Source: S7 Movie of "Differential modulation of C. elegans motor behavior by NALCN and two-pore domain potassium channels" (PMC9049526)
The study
K2P channels let potassium leak out of cells; NALCN lets sodium and other cations in. The authors used CRISPR/Cas9 to make loss-of-function (lf) mutations in K2P (twk) genes expressed in neurons of the motor circuit, and tested body curvature and touch-triggered locomotion.

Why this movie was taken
It illustrates the backward-locomotion test in twk-30(lf) mutants; S3 Movie is the wild-type counterpart. In the assay, young adults on an agar (NGM) plate with a thin bacterial lawn are gently touched on the head to trigger backward movement, and body bends are counted until the worm stops or resumes forward movement. The paper mentions a worm pick for tail touch and does not name the tool for head touch. Single panel, colour image with no fluorescent marker described. No clock, scale bar or labels are visible in the supplied frames; frame interval and scale are not stated.

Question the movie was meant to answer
How does a twk-30(lf) worm move after a gentle touch to the head, and for how long?

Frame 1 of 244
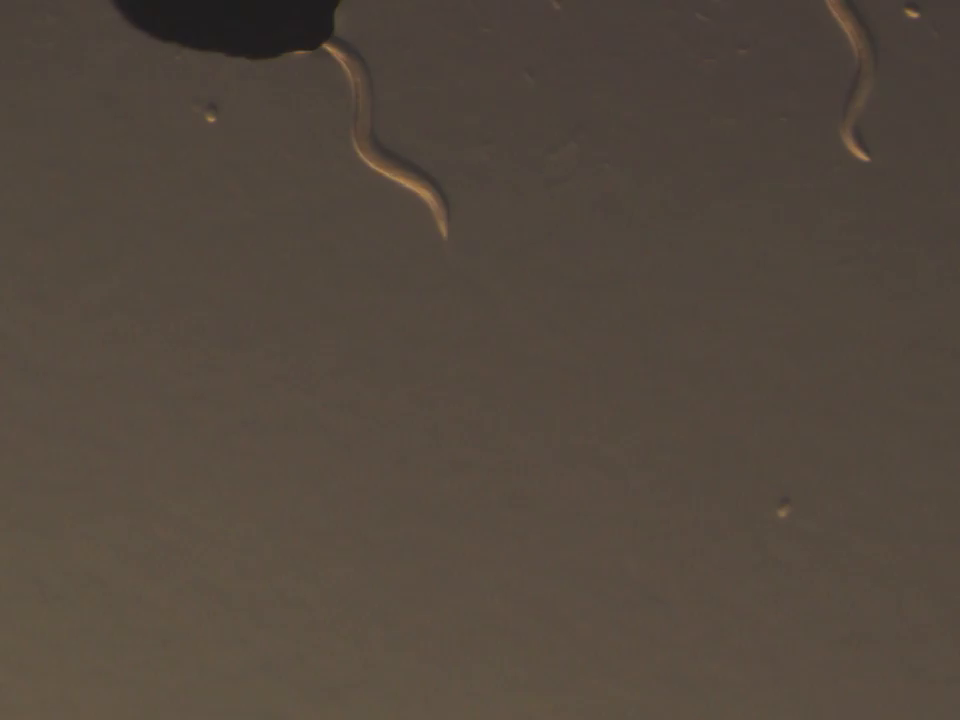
The worm is a touch-escape circuit wrapped in muscle. In wild type, gentle touch to the anterior body excites the ALM and AVM mechanosensory neurons. Their signals shift command interneurons toward backing (AVA, AVD and AVE over AVB and PVC), and AVA drives the A-type motor neurons. These excite body-wall muscle on one side while GABAergic D-type neurons relax the opposite side, so bends travel from tail to head and push the animal backward. Potassium leak through K2P channels holds such neurons below threshold, whereas NALCN's sodium leak depolarizes them. Losing TWK-30 should therefore make the neurons that normally use it more excitable, and this test asks whether that lengthens or alters the reversal. Excitability itself cannot be seen here, only the movement it produces.

The mutant is at or near the moment of stimulation: a dark object, probably the touching tool, meets or covers one end of its body, presumably the head, since the free end tapers to a tail-like point. Its body already holds alternating dorsal and ventral bends, so the muscles can form a normal-looking locomotor wave. A single frame cannot show whether it has begun to back up. A second worm nearby, similarly bent, is not being touched.

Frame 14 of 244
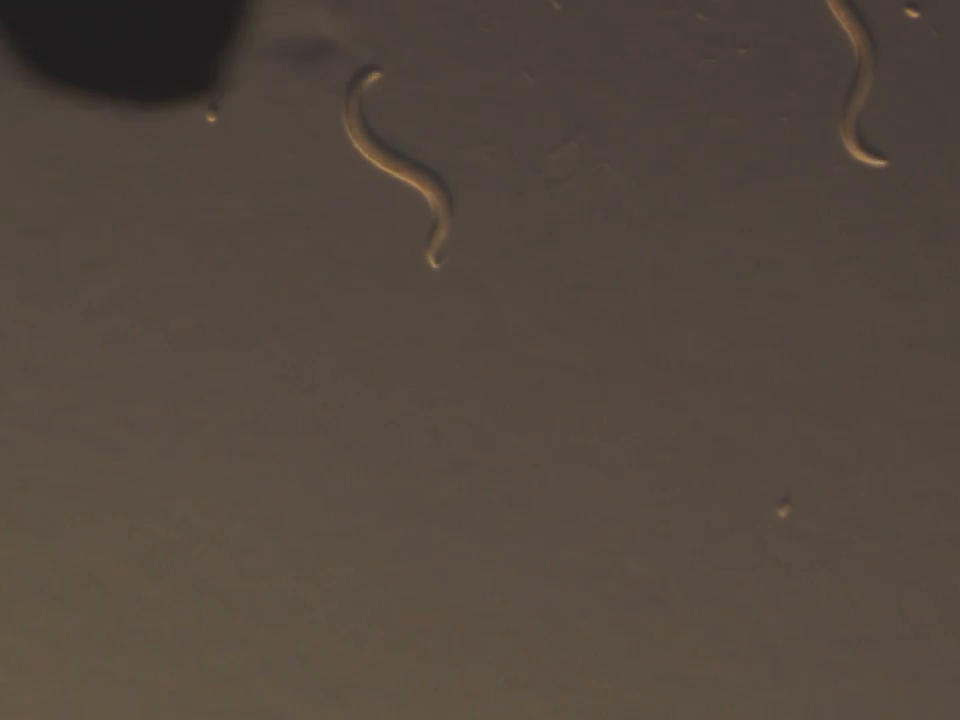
The mutant has begun its escape: after a still first half of the interval its tail starts to extend while the head is still under the tool, then the body slides away tail-first as the tool lifts. So the worm is moving itself, not being dragged. The slender free end, which ends in a thin thread like a tail spike, advances into new ground and hooks into a fresh bend, while the freed, blunter end is drawn away from the touch site. This supports the earlier reading that the head was touched and that touch-to-backing signalling works without TWK-30.

The mid-body bends stay nearly in place on the agar as the worm slips through them, so relative to the body they move headward. That is the expected pattern when A-type motor neurons start bends at the tail; their activity is inferred. The head also curls sharply. This could be active head-muscle contraction or a push from the tool. In wild type, tyramine from RIM suppresses head swings during touch-evoked reversals (PMC8932558), but one bend cannot test that here. The untouched worm only deepens its end bend slightly.

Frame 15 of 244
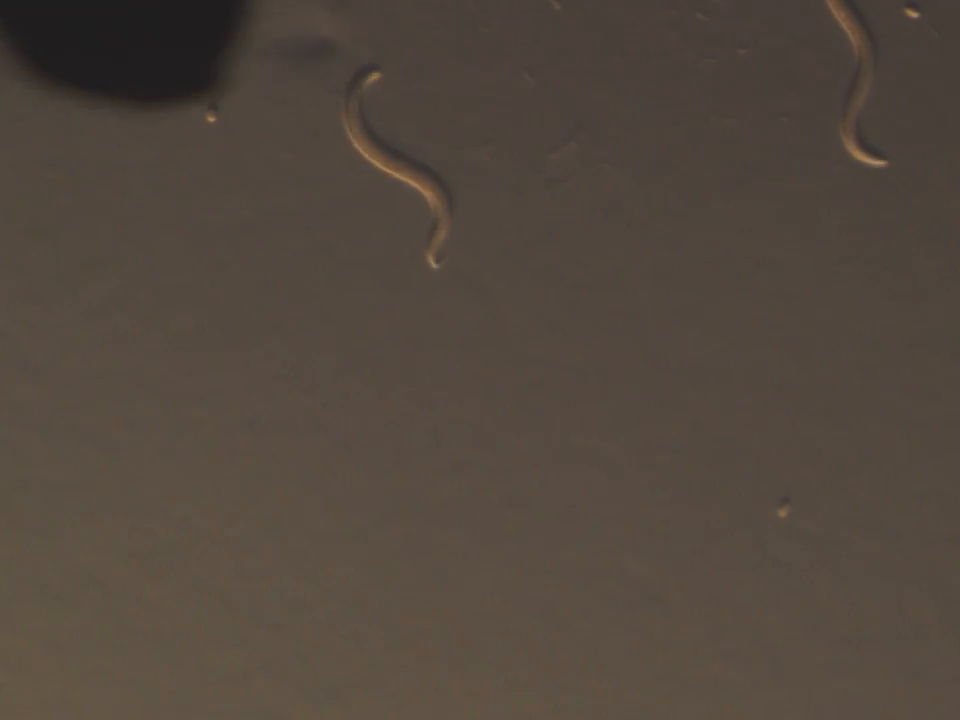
Neither worm visibly changes posture or position over this single frame step. The touched mutant keeps the same alternating bends, with its head still curled and its tail still hooked. This is not evidence that the reversal has paused or ended: a body bend depends on muscle contracting and relaxing in sequence along the body, and one step is probably too short to show that, especially as the frame interval is unknown. The tool and the untouched worm are equally still, so this could also be a repeated video frame. Whether losing TWK-30 prolongs backing has to be judged from later frames, by whether new bends keep forming at the tail and travelling headward.

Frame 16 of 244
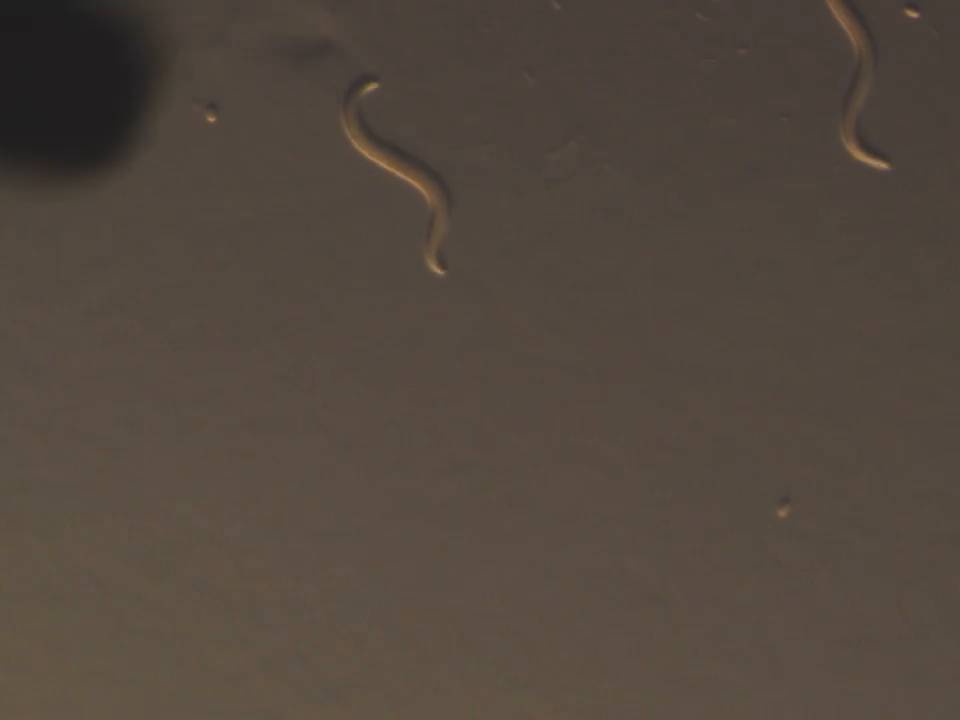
The mutant keeps backing as the tool moves farther off, so its neurons and muscles, not a continuing push, are driving the reversal. The tail tip advances a little and extends the new bend behind it, while the curled head withdraws by a similar small amount. The mid-body bends hold their places on the agar, so the worm is sliding tail-first through its own curves and each bend shifts headward along the body. Probably the backing command through AVA and the A-type motor neurons outlasts the touch, as it does in wild type. Persistence this brief says nothing yet about TWK-30.

This single step shows clear movement, so frame 15 was more likely a repeated frame or a momentary hold than too short a step, as I suggested. The untouched worm's visible end also creeps forward slightly, consistent with its own crawling; its direction is unclear because its other end is out of view.

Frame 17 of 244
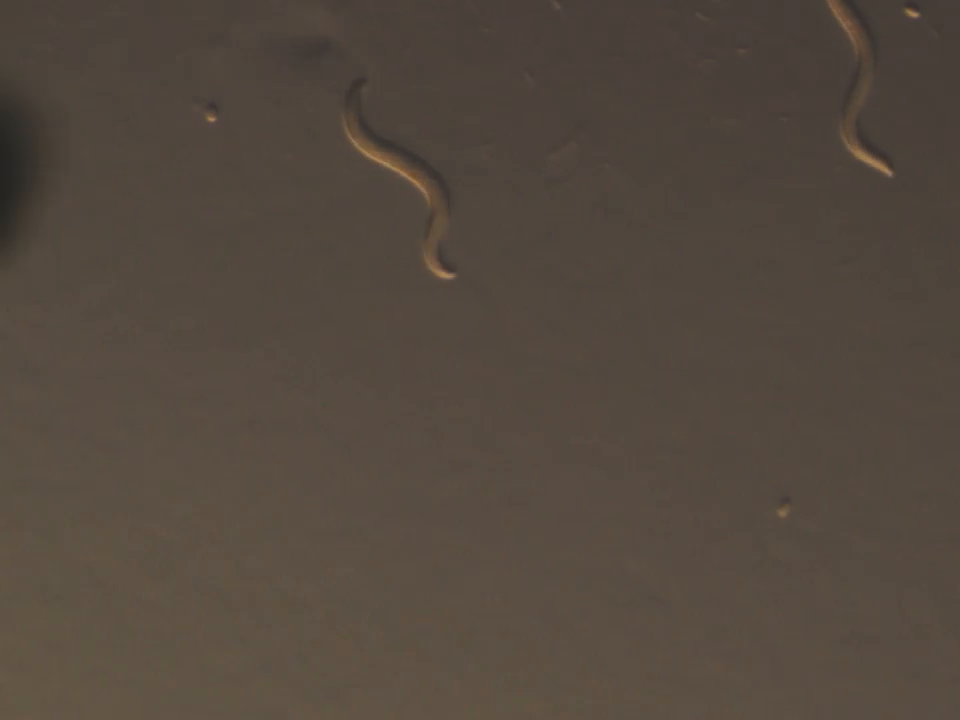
The mutant is still backing under its own drive, with the tool now almost out of view. Its leading end pushes a little farther and deepens the newest bend, so muscle there is probably contracting more strongly on the inner side. The trailing end draws back along its own curved path, and the mid-body bends barely shift on the agar. Relative to the body, the wave therefore keeps passing from the leading to the trailing end, as expected if A-type motor neurons are still driving it.

The presumed head loses much of its curl by retracing that curve rather than swinging to a new side. This fits a head following the body passively, but one step cannot show whether head swings are suppressed. The withdrawing end also looks narrow here, so my head–tail assignment rests on the touch, the caption and the thread-like tip seen on the leading end at release, more than on this frame's outline.

The untouched worm's visible end extends and turns slightly, so it is moving without this touch.

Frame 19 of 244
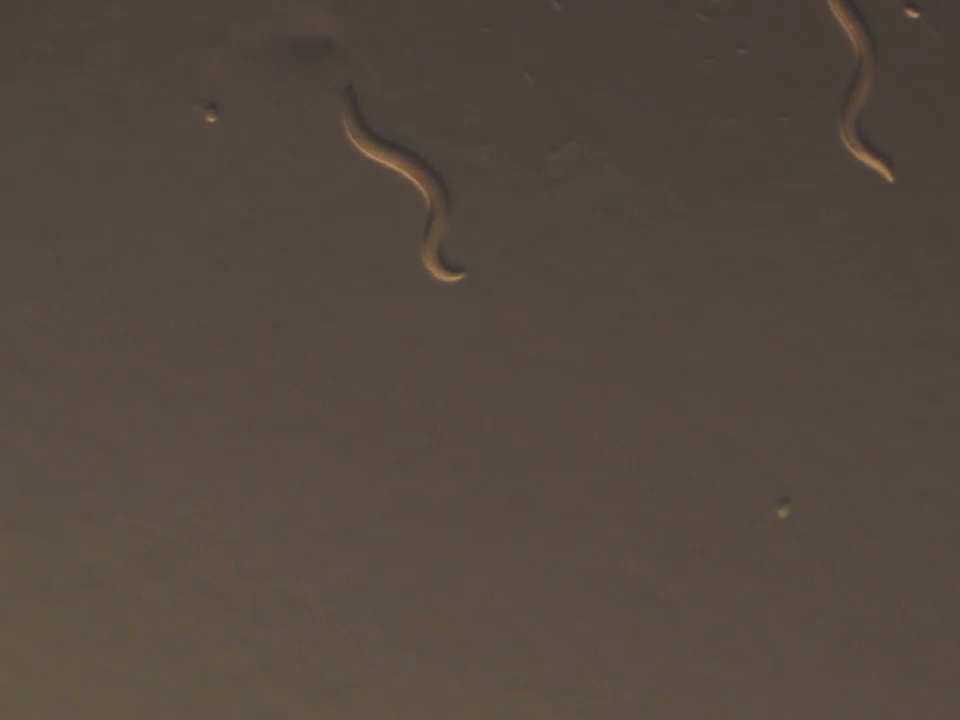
The mutant keeps backing with the tool now out of view, so its own circuit is sustaining the reversal. Its leading tail end slides a little farther and curves more tightly toward the same side, closing the newest bend into a hook. Muscle on the inner side there is probably still contracting, with D-type neurons relaxing the outer side. The tail has not yet turned the opposite way, so the next half-cycle of the wave has not visibly begun.

The presumed head withdraws almost exactly along its former curve and has lost most of its curl, while the mid-body bends stay nearly fixed on the agar. This strengthens the view that the head is being drawn passively along the body's track, with no side-to-side swing visible so far. Losing TWK-30 has not disrupted this head–body coordination, but the reversal is still too short to judge its duration.

The untouched worm's visible end advances only slightly.

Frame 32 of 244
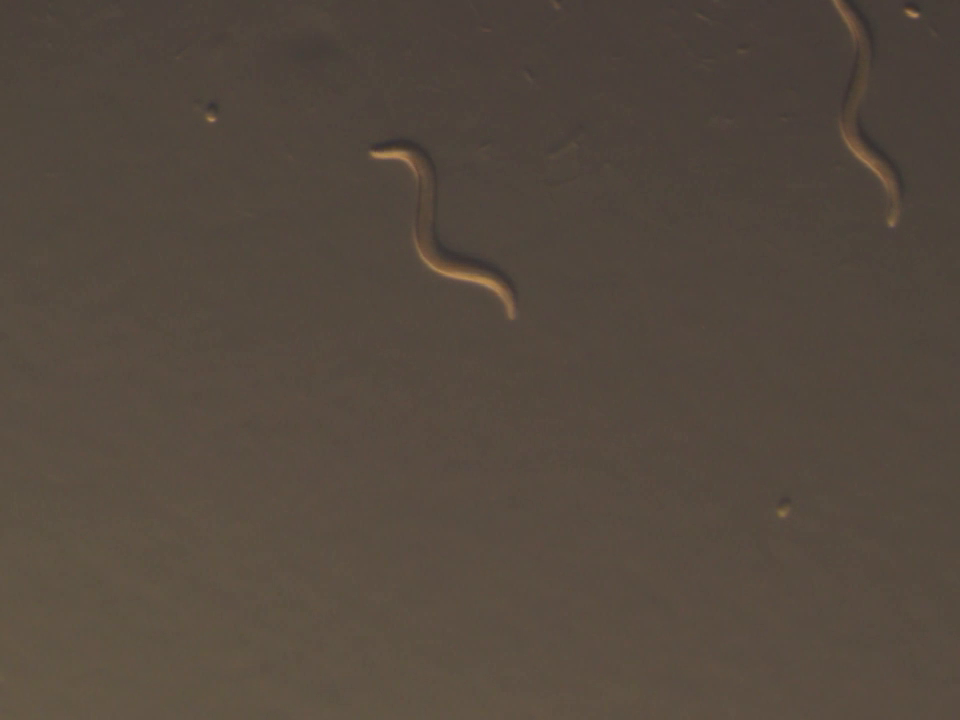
The mutant keeps backing and its motor circuit completes the switch I was waiting for: a new bend forms at the tail on the opposite side. The tail first slides out of its hook and straightens, then turns the other way while still advancing. The muscle on what was the outer side has probably become the contracting side, as A-type neurons for the opposing dorsal and ventral muscles trade activity and D-type neurons relax the stretched side.

The former hook stays almost in place on the agar but now lies nearer mid-body, and the earlier mid-body bend has reached the head region. The wave is therefore clearly travelling headward, and losing TWK-30 leaves this alternation intact. The head follows close to the body's old track without a large side swing, consistent with head suppression during backing.

Backing shows no sign of ending, so its duration remains open. The untouched worm also extends and reverses its end bend, so it is crawling without this touch.

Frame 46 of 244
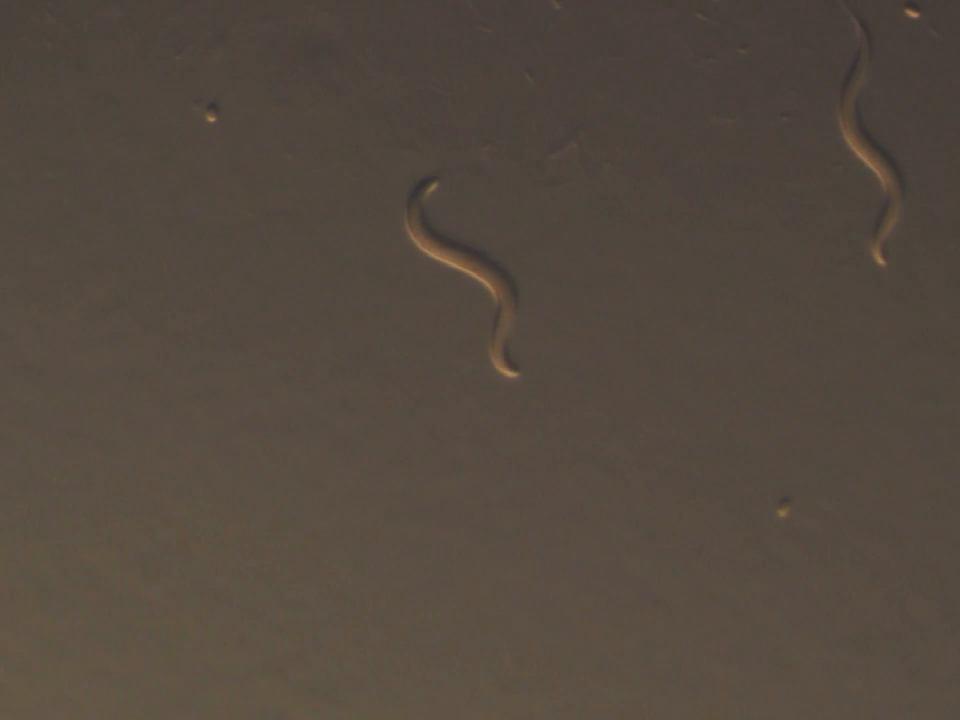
The mutant's motor circuit carries the reversal through another half-cycle. The leading end first deepens its bend, then the tip turns to the opposite side while still advancing. Muscle on the two sides there has presumably traded contraction again. The older bends hold nearly still on the agar and the body slides through them without a visible pause, so the wave still runs from leading to trailing end. Losing TWK-30 therefore still leaves this alternation intact.

The trailing end, presumed to be the head, swings about a body width off its old track and curls to the other side. This weakens my claim of passive following: the arriving body wave may extend into head muscle, or the head may bend actively.

The untouched worm now shows its whip-like tail trailing, so it is crawling forward. The mutant's leading end had the same kind of thin thread at its tip when it was touched, so although that end looks blunt here, probably because of posture and lighting, the mutant is leading with its tail and backing.

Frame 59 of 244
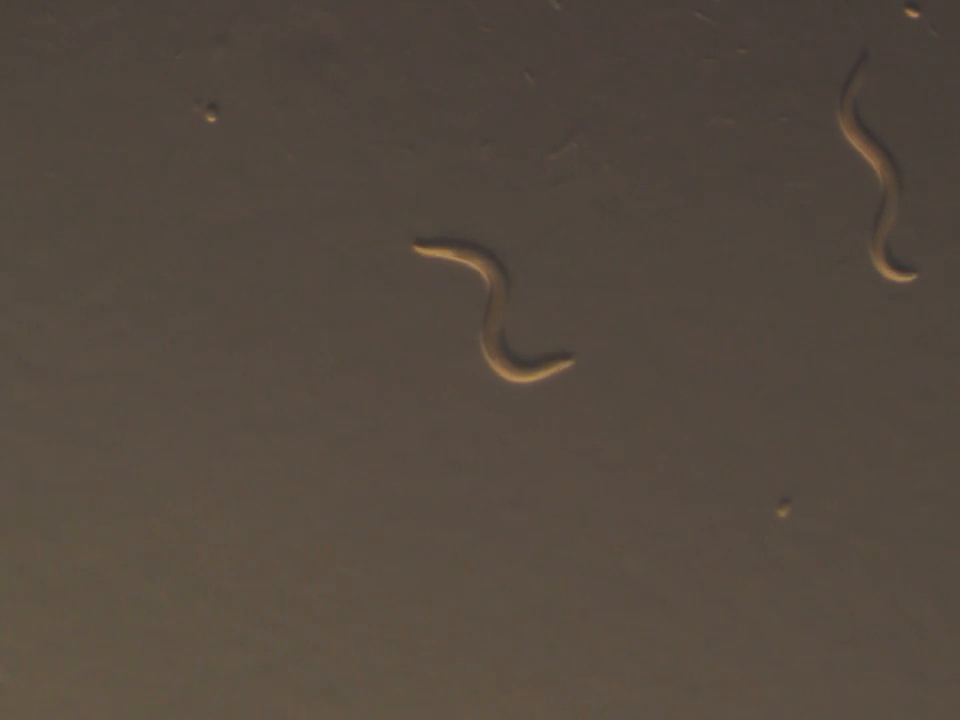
The mutant's motor circuit carries the reversal on without a visible stop, building last interval's small tip turn into a full body bend. The leading end, presumed tail, sweeps round and the bend grows as more body slides into it. Muscle on its inner side has probably shortened along a longer stretch, while D-type inhibition relaxes the outer side. Late on, the tip stops curling and begins to straighten, perhaps the start of the next switch of sides, though it has not yet curved the opposite way.

The older bends stay nearly fixed on the agar and so shift toward the trailing end, which withdraws through its own curl and flattens. It shows no large new side swing, so the head excursion I noted before was not sustained.

The leading end again tapers to a finer point than the trailing one, as a leading tail should. Bends still keep coming without TWK-30, but the reversal's total length remains open. The untouched worm continues forward.

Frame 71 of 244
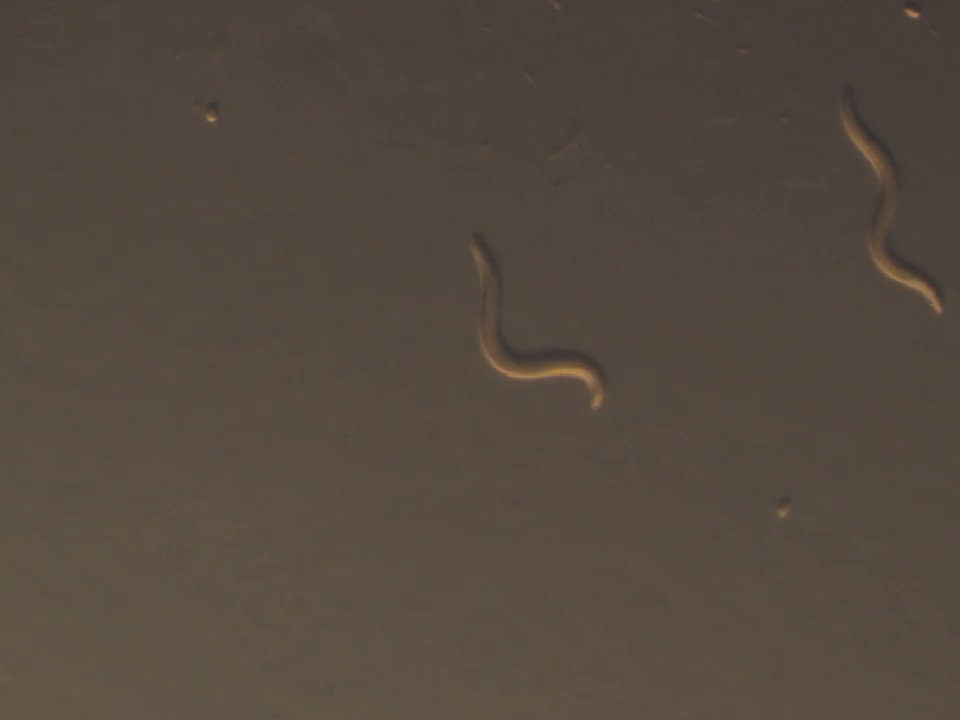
The mutant's motor circuit completes the switch of sides that the straightening tip hinted at, adding another half-cycle without a visible stop. The leading end first straightens as it slides on, then hooks steadily the opposite way, so contraction there has presumably passed to the opposing muscle while D-type inhibition releases the side that was shortened. The large bend behind it stays nearly fixed on the agar and therefore shifts toward the trailing end, the direction expected for A-type drive during backing.

The trailing end first retraces its old bend, then unbends across it, ending about a body width outside the track. This resembles the earlier excursion and weakens strict passive following: it may be active muscle relaxation and contraction, perhaps in the head, or slipping on the agar. That end looks slender here and the leading tip blunt, but outline at this scale changes with posture and lighting, so it does not outweigh the touch and the thin tail thread seen at release. The untouched worm keeps crawling forward.

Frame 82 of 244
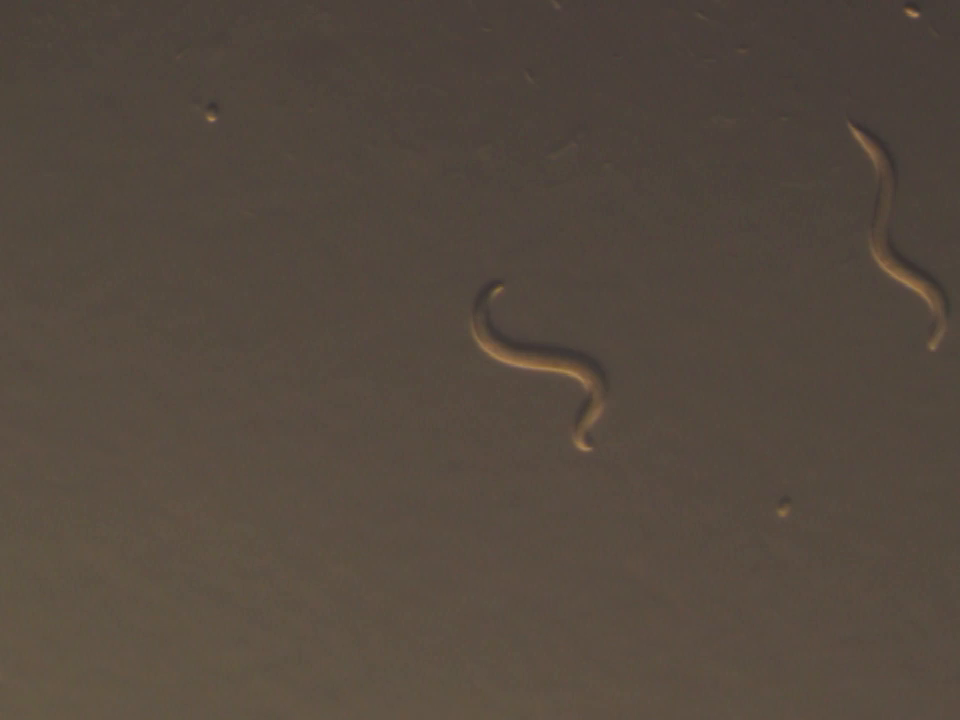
The mutant's motor circuit starts yet another half-cycle, so the escape has not stopped. The leading end first drives its hook farther forward and straightens, then, late in the interval, its tip turns sharply to the opposite side. Contraction has probably passed between dorsal and ventral muscles again, as it did after the earlier tip turn that grew into a full bend. The previous hook now lies farther back along the body, so the wave still runs toward the trailing end.

That end curls steadily toward the inner side of the arriving large bend, ending off its old track. This suggests that the body wave is reaching muscle there, rather than an independent swing, although slipping may contribute. The untouched worm's whip-like tail follows its own track more closely, as a trailing tail should, whereas the mutant's trailing head bends with the wave. Alternation persists without TWK-30.

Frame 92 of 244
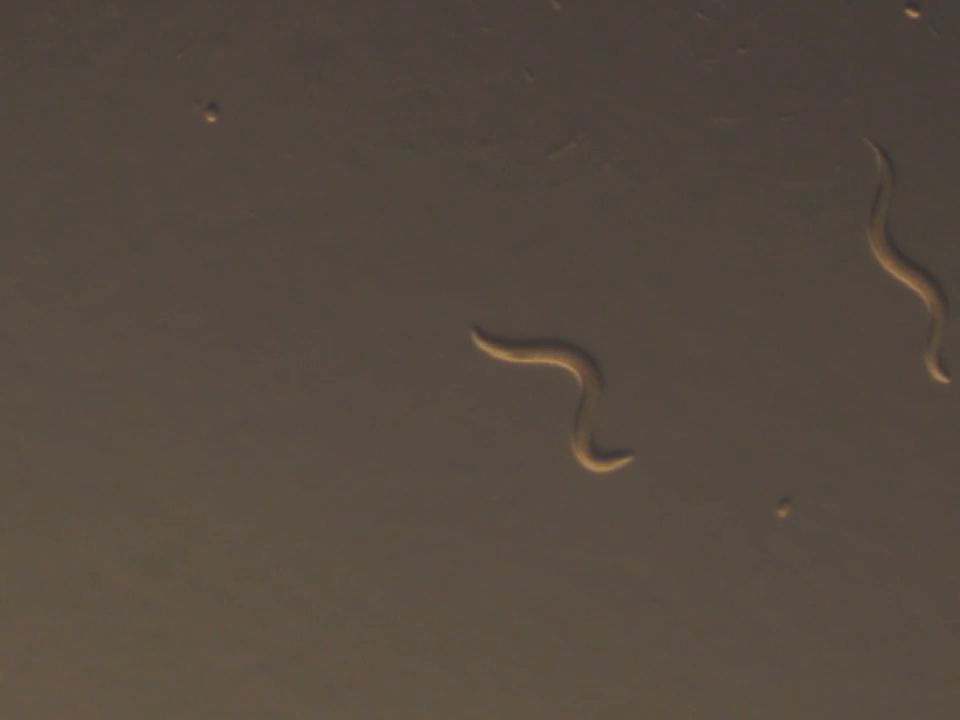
The mutant's motor circuit continues its escape, turning last interval's tip turn into a full bend on the new side. The leading end, presumed tail, slides on and its short hook lengthens into a broad curve, probably because contraction on the new inner side is recruiting more muscle while D-type inhibition relaxes the outer side. Bends behind it hold nearly still on the agar, so the wave keeps moving toward the trailing end.

The presumed head loses its tight curl by withdrawing along that same curve, with no large side swing. This fits passive following better than the previous interval did; its earlier curls were probably brief extensions of the body wave. The leading tip again looks the more pointed, in keeping with a leading tail.

The untouched worm crawls forward a shorter distance, so the touched one seems still driven at escape vigour. Without wild type, this cannot be credited to TWK-30 loss.

